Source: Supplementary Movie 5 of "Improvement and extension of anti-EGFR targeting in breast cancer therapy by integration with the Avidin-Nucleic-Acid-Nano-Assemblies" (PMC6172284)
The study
The authors build ANANAS, soft nanoparticles about 120 nm across made of avidin and nucleic acid, attach the anti-EGFR antibody cetuximab, and compare them with antibody conjugates and untargeted particles as carriers into cultured human breast cancer cells.

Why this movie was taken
It is the later part of live imaging of particles carrying about 10 cetuximab each and the dye Atto488 (15 µg/mL). Cells in a flow chamber at 37 °C were briefly perfused with particles (about 10 min), then kept under gentle particle-free flow to remove unbound material. Left panel: MDA-MB-231 (high EGFR). Right panel: MCF-7 (lower EGFR). Green is Atto488, marking particles; its brightness is not affected by local pH. Blue is Hoechst, marking nuclei; grey is phase contrast. Widefield microscope, 60x objective, one frame every 6 min; the printed clock runs from 60 to 414 min. Scale bars 20 µm.

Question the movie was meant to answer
Where is the particle signal in each cell line over the hours after the first hour, and does its position or amount change?

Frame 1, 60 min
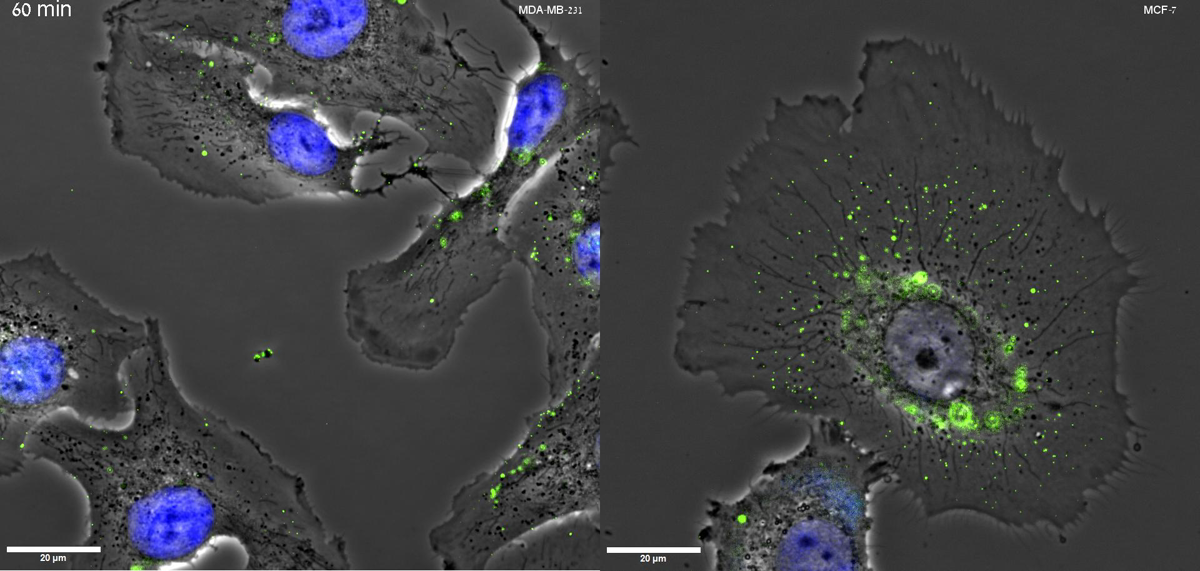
Both breast cancer lines carry EGFR, the receptor that cetuximab on the particles recognises. In other work, antibody-bound EGFR, especially when a multivalent ligand clusters it, is internalised into early endosomes. Motors then carry these along microtubules toward the nucleus, where cargo is recycled to the surface or matures into late endosomes and lysosomes. With free particles washed away, the movie follows the fate of a single load. Because Atto488 ignores pH, acidification alone should not dim it; a loss would instead suggest export, breakdown with dye escape, or bleaching.

By 60 min much of that load already appears to be inside. The widely spread MCF-7 cell holds many small puncta across its cytoplasm and larger bodies crowded around the nucleus, as expected of cargo delivered inward. Several of these look like rings, probably particles lining swollen endosomes, though defocus in widefield can mimic this. The MDA-MB-231 cells hold scattered puncta and a few juxtanuclear clusters, while other particles sit on thin processes between cells and on a cell-free fragment, so some may still be outside. Despite its lower EGFR, this MCF-7 cell shows more signal, but one cell cannot rank the lines. Nuclei show no clear particle signal.

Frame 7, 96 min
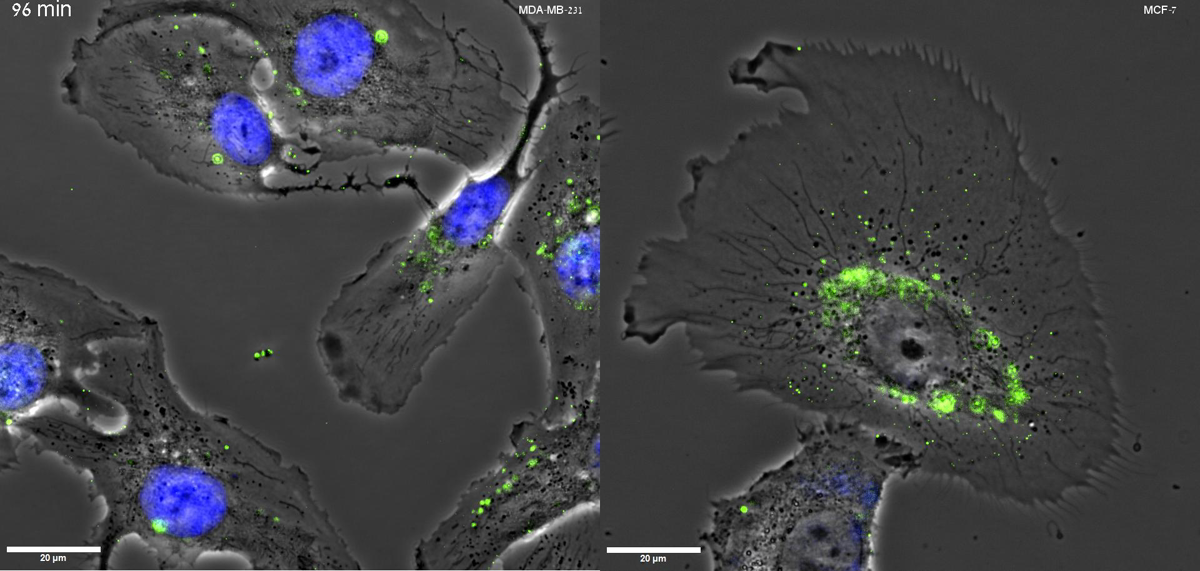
The MCF-7 cell is gathering its scattered load around the nucleus. Its peripheral puncta thin out steadily from 60 to 96 min while the perinuclear bodies become a dense, nearly continuous arc. That pairing favours inward transport, probably by dynein along microtubules, with endosomes clustering and fusing as they mature; some recycling or focus change could add to the peripheral loss. The cell-free fragment stays clearly labelled, which argues against general bleaching. Fewer distinct rings remain, so those vesicles have probably shrunk, merged or become crowded.

In the MDA-MB-231 line, a crawling cell moves its nucleus about 20–25 µm toward its broad lamella. Its particle clusters, already ahead of the nucleus, move less, so the nucleus catches up with them: closeness to the nucleus here partly reflects migration. More clusters become visible there, consistent with endosomes gathering near the centrosome, though neither it nor endosome identity is marked. Some particles remain on the drawn-out fibre between cells.

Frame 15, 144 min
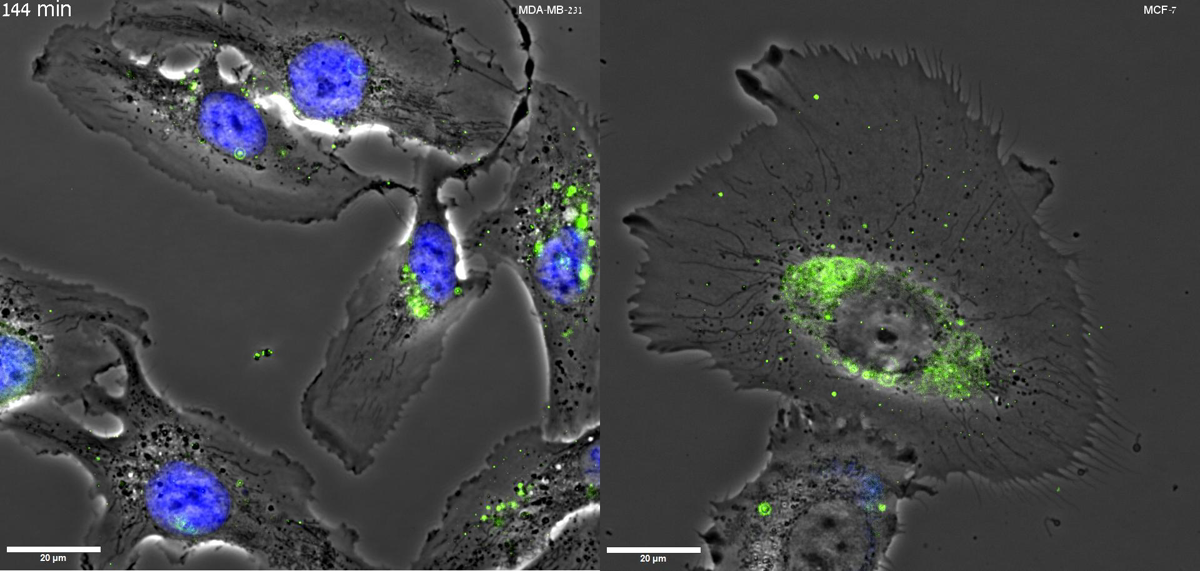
Both lines now hold most visible cargo in compact juxtanuclear pools, as expected when maturing endosomes cluster and feed late endosomes and lysosomes. The crawling MDA-MB-231 cell gives the clearest case: its loose puncta contract into a dense cap by about 114–120 min, then keep pace with the nucleus, which advances roughly 15 µm. Because the puncta also draw together, nuclear catch-up alone cannot explain the cap; dynein-driven gathering is likely.

In the MCF-7 cell, most of the large perinuclear bodies and rings, still distinct at 102 min, give way to finer, crowded granules in two caps at opposite nuclear poles, while a row of ring-like bodies persists along one long side of the nucleus. Vesicle division, tubulation or shrinkage could do this, so maturation here need not simply mean fusion. Softer focus may exaggerate the haze, which stays perinuclear and does not demonstrate cytosolic release.

The MCF-7 perinuclear signal rises by about a quarter from 96 to 144 min, more than the few remaining peripheral puncta could supply. Cargo too dim to see while dispersed may be becoming visible as it concentrates.

Ring-like bodies overlap some MDA-MB-231 nuclei, probably as vesicles above, below or against them; no nucleus fills with signal.

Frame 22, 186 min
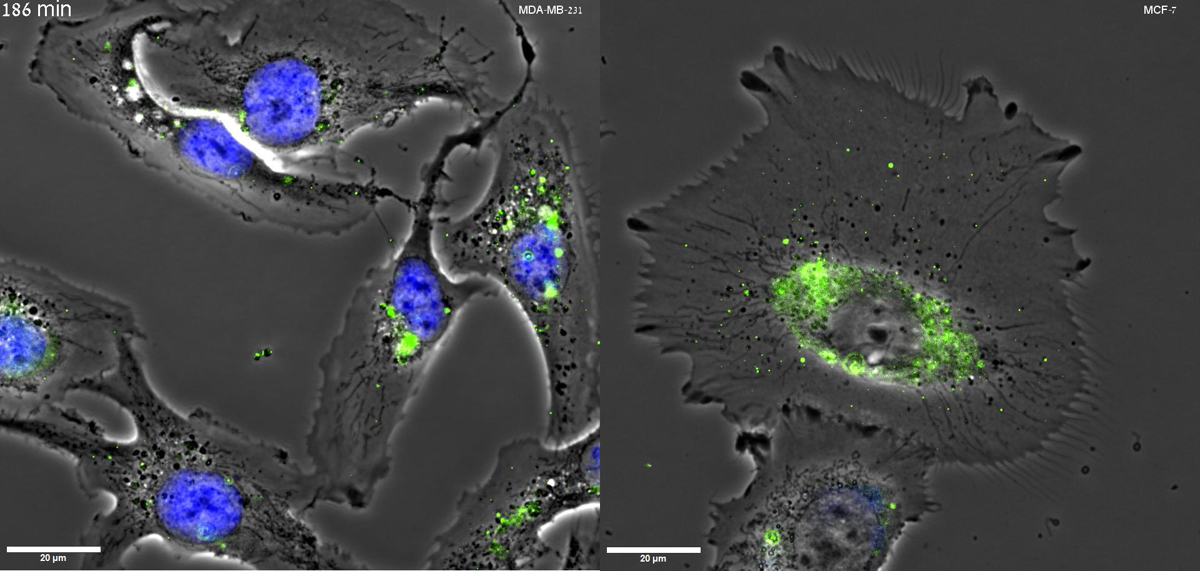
The cells are now holding and compacting their load rather than gathering it from afar, which fits cargo entering late endosomes and lysosomes. In the crawling MDA-MB-231 cell, the loose cap tightens into one intense body by about 168–186 min, with a few separate vesicles beside it. Nucleus and cap advance together by only about 8 µm, so the compaction is not nuclear catch-up; vesicles are probably docking tightly or fusing. Its neighbours keep larger, separate clusters, and the two cells sliding against each other hold few particles, so uptake and sorting vary within the line.

The MCF-7 cell keeps its perinuclear pool, with granules spreading around the nucleus between the two caps and the row of ring-like bodies still lining one nuclear side. Its perinuclear signal continues to creep upward although few puncta remain outside to feed it, so crowding, a thicker cell centre, or dye brightening as particles come apart may contribute. Sparse peripheral puncta remain, perhaps recycling or late-arriving cargo. Neither line shows signal loss or nuclear filling, giving no visible evidence of large-scale export or dye release.

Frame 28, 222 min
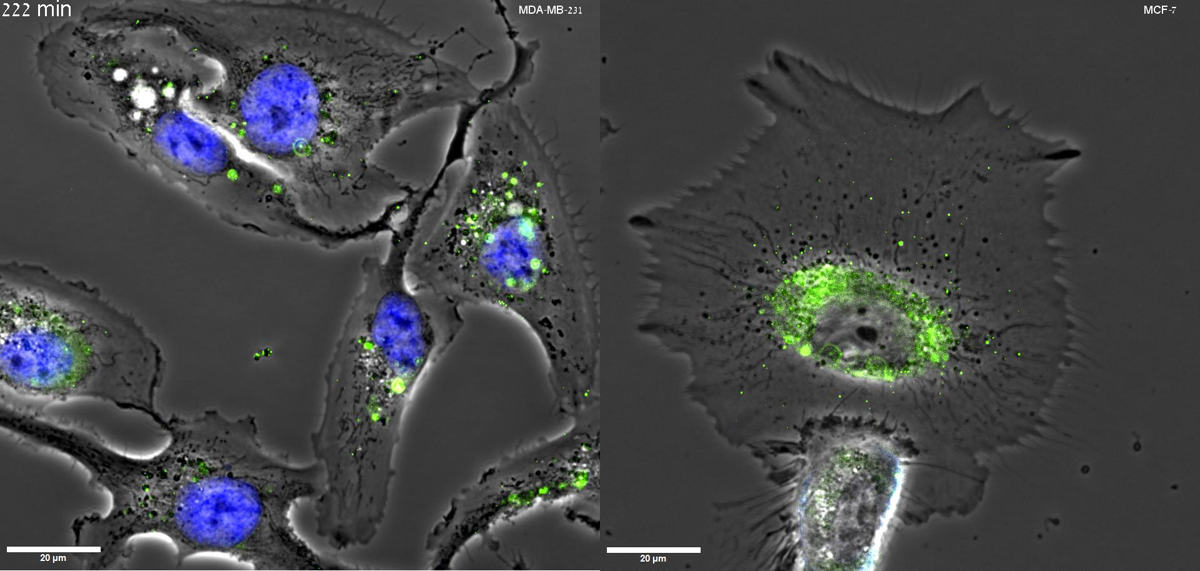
The particles remain in vesicles near the nucleus, but those vesicles are still being rearranged. In the crawling MDA-MB-231 cell, the compact body starts to split by 192 min and by 198–204 min is a round vesicle against the nucleus with smaller ones beyond it, farther ahead in the lamella. The earlier body was therefore at least partly a reversible cluster, not a completed fusion, and some vesicles now sit farther from the nucleus even as it advances about 8 µm toward them. The cell-free fragment stays labelled, so the body's smaller bright area probably reflects separation or focus rather than bleaching.

In the lower of the two apposed MDA-MB-231 cells, a particle vesicle appears to move about 6 µm back toward the nucleus from 198 to 222 min while the nucleus hardly moves, consistent with continuing dynein-driven delivery, although six-minute sampling leaves its identity uncertain.

The large MCF-7 cell spreads its two caps into a nearly continuous perinuclear collar. Its neighbour contracts abruptly between 210 and 222 min, leaving retraction fibres; loss of adhesion, mitotic rounding or stress could explain this. The large cell's lamella then extends beside it.

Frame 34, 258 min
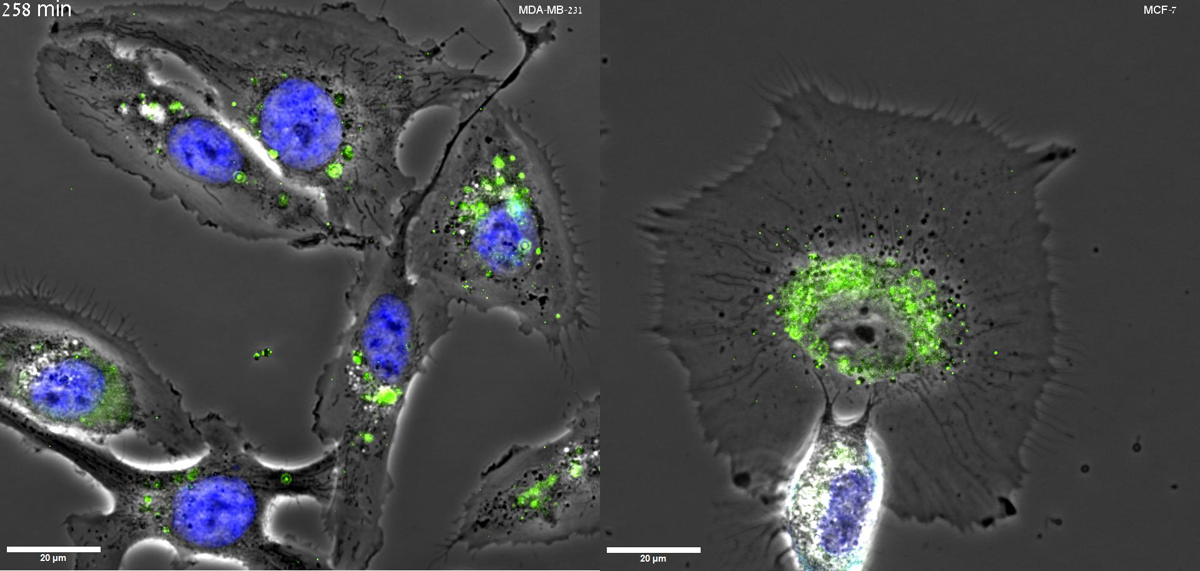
The particles stay in perinuclear vesicles while those vesicles rearrange and the cells move around them. In the crawling MDA-MB-231 cell, vesicles regroup into a bright cluster just ahead of the nucleus, as its lamella extends, supporting reversible clustering over a permanent merger. In the lower apposed cell, a vesicle moves only slightly while the nucleus shifts about 3–4 µm and meets it, so this approach is mostly nuclear movement. Its ring at 258 min could be membrane-lining cargo or defocus. That cell's phase-bright vacuoles, largely particle-free, shrink abruptly after 252 min, through emptying, collapse or focus change.

The large MCF-7 cell keeps a looser, granular collar while peripheral puncta become sparser, consistent with further inward delivery, though recycling or focus could contribute. It withdraws its upper spikes and extends lamella beside its contracted neighbour. That neighbour stays tethered, and its Hoechst-labelled nucleus becomes visible but remains a single oval without a metaphase plate, making mitotic rounding less likely; detachment or stress fits better. No nucleus fills with particle signal.

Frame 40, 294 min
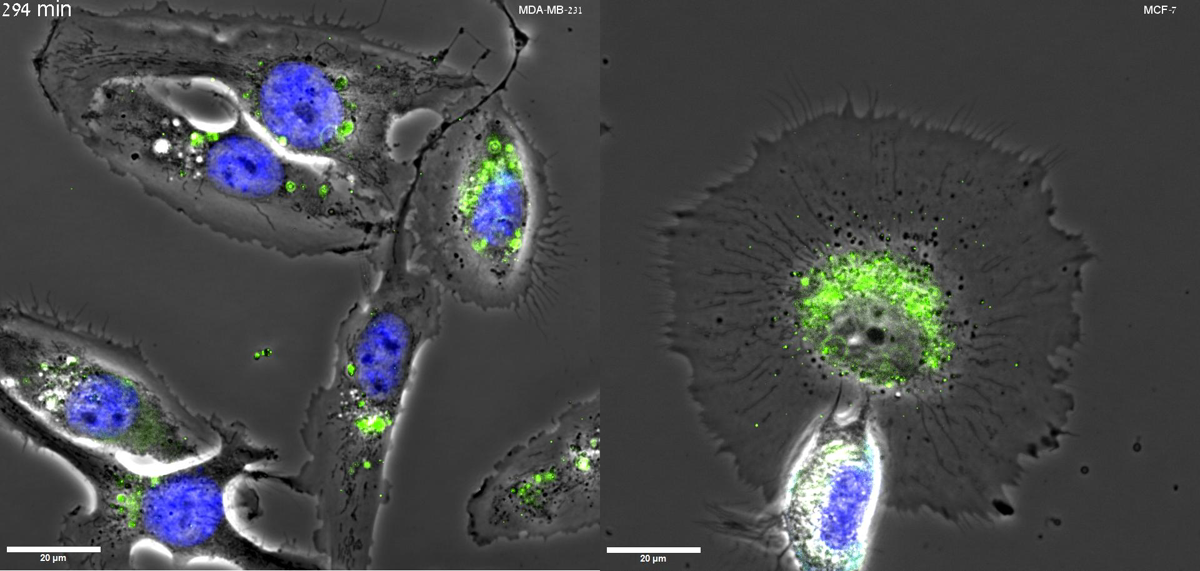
The cells keep their load in perinuclear vesicles, and changes in cell shape now account for much of the local crowding. The MDA-MB-231 cell beside the drawn-out fibre pulls in its spread margin, mainly from 276 min; its vesicles pack against a narrowing nucleus, so this concentration needs little extra transport. In the crawling cell, the bright cluster keeps pace with a nucleus advancing about 4 µm. The lower apposed cell likewise carries nucleus and vesicles together by nearly 10 µm; its phase-bright vacuoles persist as spheres, so their earlier shrinkage was not wholesale emptying. The upper apposed cell, once sparsely labelled, shows brighter vesicles around its nucleus while the cell-free fragment changes little, so it is probably still concentrating its own dispersed cargo.

A neighbouring MDA-MB-231 cell holds a finer haze on one side of its nucleus. Its confinement there suggests unresolved or defocused vesicles, or autofluorescence, rather than dye freely released into cytosol.

The large MCF-7 cell rounds its lamella into a disc while its collar condenses into a crescent, densest away from its tethered neighbour. That neighbour still shows one oval nucleus, further weakening the mitotic explanation.

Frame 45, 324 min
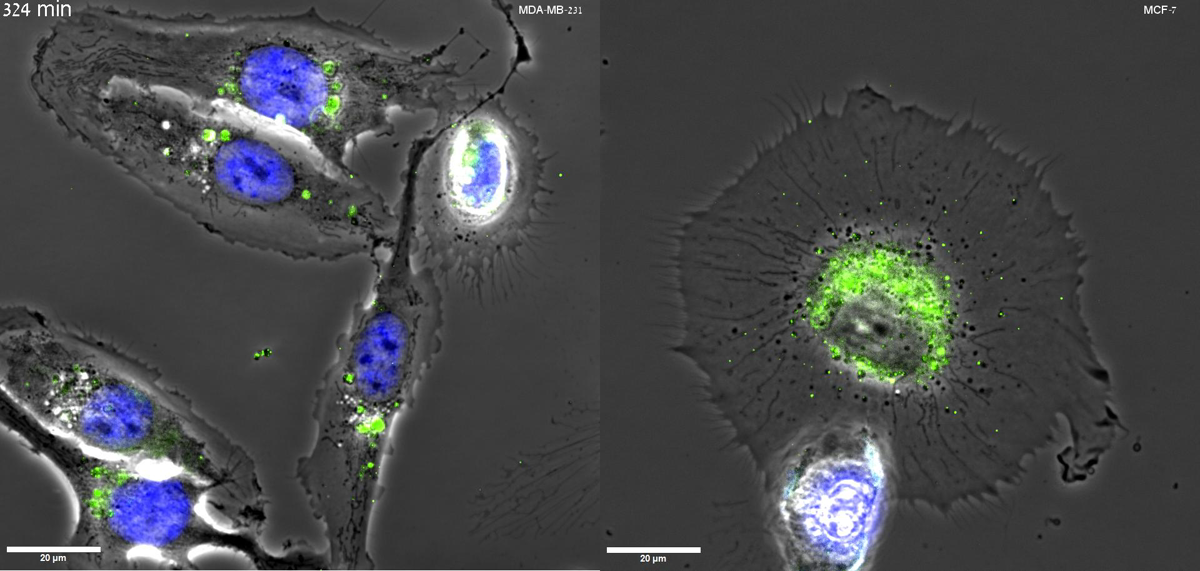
The surviving cells keep their load beside the nucleus, while several other cells change shape or leave, so lost signal is not necessarily export. The MDA-MB-231 cell beside the fibre retracts steadily, leaving retraction fibres, and is a compact, phase-bright oval by 324 min. Its vesicles crowd the nucleus, then become hard to see under the bright halo, so its load cannot be judged. Weakening adhesion or pre-mitotic rounding could explain this; no condensed chromosomes are resolved. Another MDA-MB-231 cell disappears between 306 and 312 min, leaving fibres on the substrate: it probably detached with most of its particles. The upper apposed cell keeps brightening around its nucleus.

The MCF-7 neighbour abruptly loses its spindle shape and tethers between 294 and 300 min, swells with bleb-like edges, and shows a brighter, irregular Hoechst pattern. This favours death, probably with membrane rupture. The large MCF-7 cell retains its collar, now reaching further around the nucleus. Its fine peripheral puncta increase only slightly, continuing a slow rise that began before the neighbour died, so recycling or focus explains them better than particles released by that cell.

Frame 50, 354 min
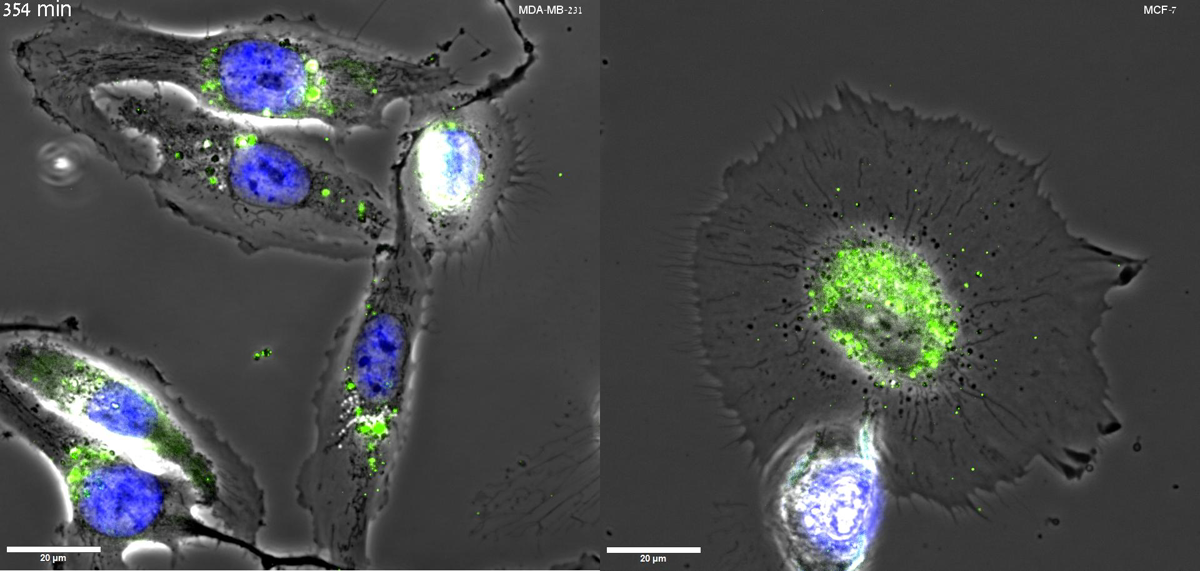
The cells still keep most visible particles in perinuclear vesicles; the sudden extra signal at 354 min is probably an imaging change rather than biology. Between 348 and 354 min the particle signal jumps together in the MDA-MB-231 cell with the haze, the upper apposed cell, the crawling cell and the rounded cell, and the lifeless fragment brightens too. A change of exposure, focus or background level would do this, and would lift a dim haze most. The haze, faint on both sides of the nucleus before, therefore cannot be read as a six-minute burst of endosomal escape. Its source may be defocused vesicles, autofluorescence or some free dye.

In the lower apposed cell, two vesicles travel about 7 µm while the nucleus follows by only 4 µm, ending clustered against it. The rounded MDA-MB-231 cell stays anchored, and particles are again visible around its nucleus, so it had not lost its whole load, though the brightness step helps reveal them. Its oval nucleus gives no support for mitosis.

The large MCF-7 cell, recorded in another field without this jump, extends a pointed protrusion from about 336 min and draws in its opposite margin. Its collar becomes rounder, with peripheral puncta still sparse. Its neighbour remains inert, consistent with death.

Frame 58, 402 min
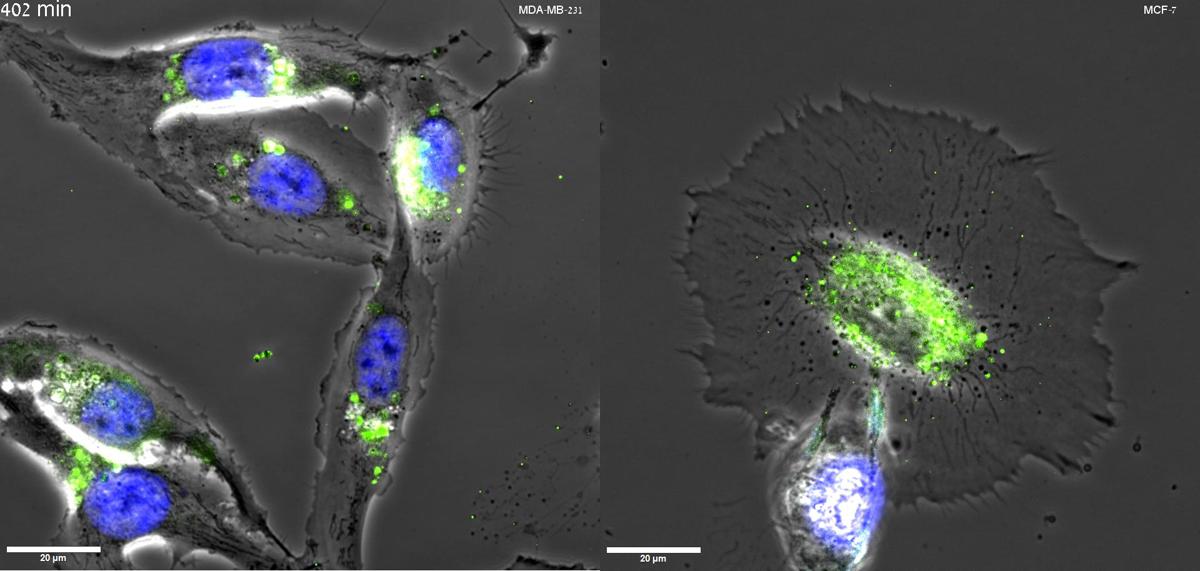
The cells keep their particles in perinuclear vesicles, and respreading now reveals load that cell thickness had obscured. The rounded MDA-MB-231 cell flattens steadily; as its halo recedes, a dense vesicle cap appears beside one undivided nucleus. It therefore kept load through rounding, which was reversible retraction rather than mitosis. The haze-filled cell also spreads: by 402 min its haze has thinned on the far side of the nucleus but persists on the vesicle-rich side, where separate granules sharpen. A thinner cytoplasm would weaken defocused vesicles, autofluorescence and free dye alike, so the source stays open.

In the lower apposed cell, a bright vesicle and a dimmer, granular one several micrometres apart meet by about 372 min and overlap at 396 min. They remain distinguishable by brightness, and by 402 min the dimmer one appears to lie nearer the nucleus, as if the two were sliding past each other rather than fusing.

The departed cell's retraction fibres break into beads, a few carrying particles: a small, real route of loss to the substrate.

The large MCF-7 cell stretches its collar into an oblique oval, probably following the shape of its nuclear region. Its peripheral puncta stay sparse and its total signal changes little.

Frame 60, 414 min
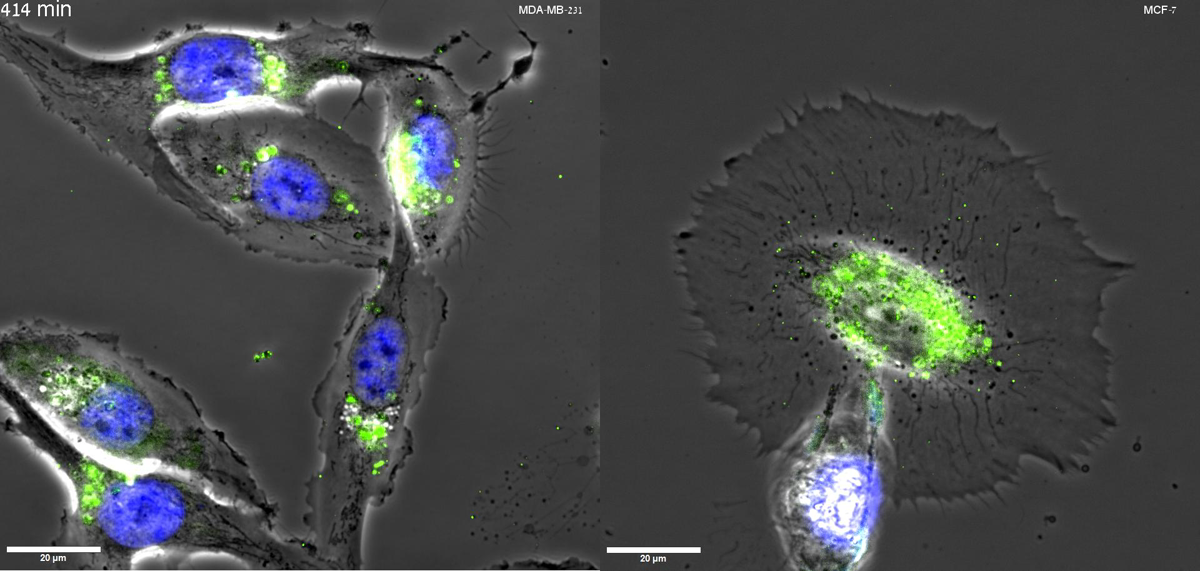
The cells end the movie with most visible particles still in perinuclear vesicles, and these remain mobile. In the lower apposed MDA-MB-231 cell, the bright vesicle and its dimmer partner draw apart by 414 min with their order along the cell reversed: the bright one now lies farther from the nucleus, with a small punctum beyond it. Passing, or brief docking, therefore explains their meeting better than fusion. The haze-filled cell keeps flattening against its neighbour; its haze remains on the vesicle-rich side of the nucleus and weak on the far side, while ring-like vesicles stay distinct, so nothing here shows fresh dye release.

The large MCF-7 cell keeps its oblique collar. Its granules look rounder and more separate, probably from clustering or a focus change, and its lamella holds only sparse puncta.

Since 60 min, the clearest change has been in position, from scattered to perinuclear. No surviving cell shows an obvious large loss; the large MCF-7 cell instead displays roughly twice its starting signal, although washing left no obvious new supply. Crowding of formerly invisible cargo, a thicker cell centre, dye unquenching or autofluorescence could explain that. Late endosomes or lysosomes are the likely destination, but no marker identifies them, and no nucleus visibly fills with particle signal.

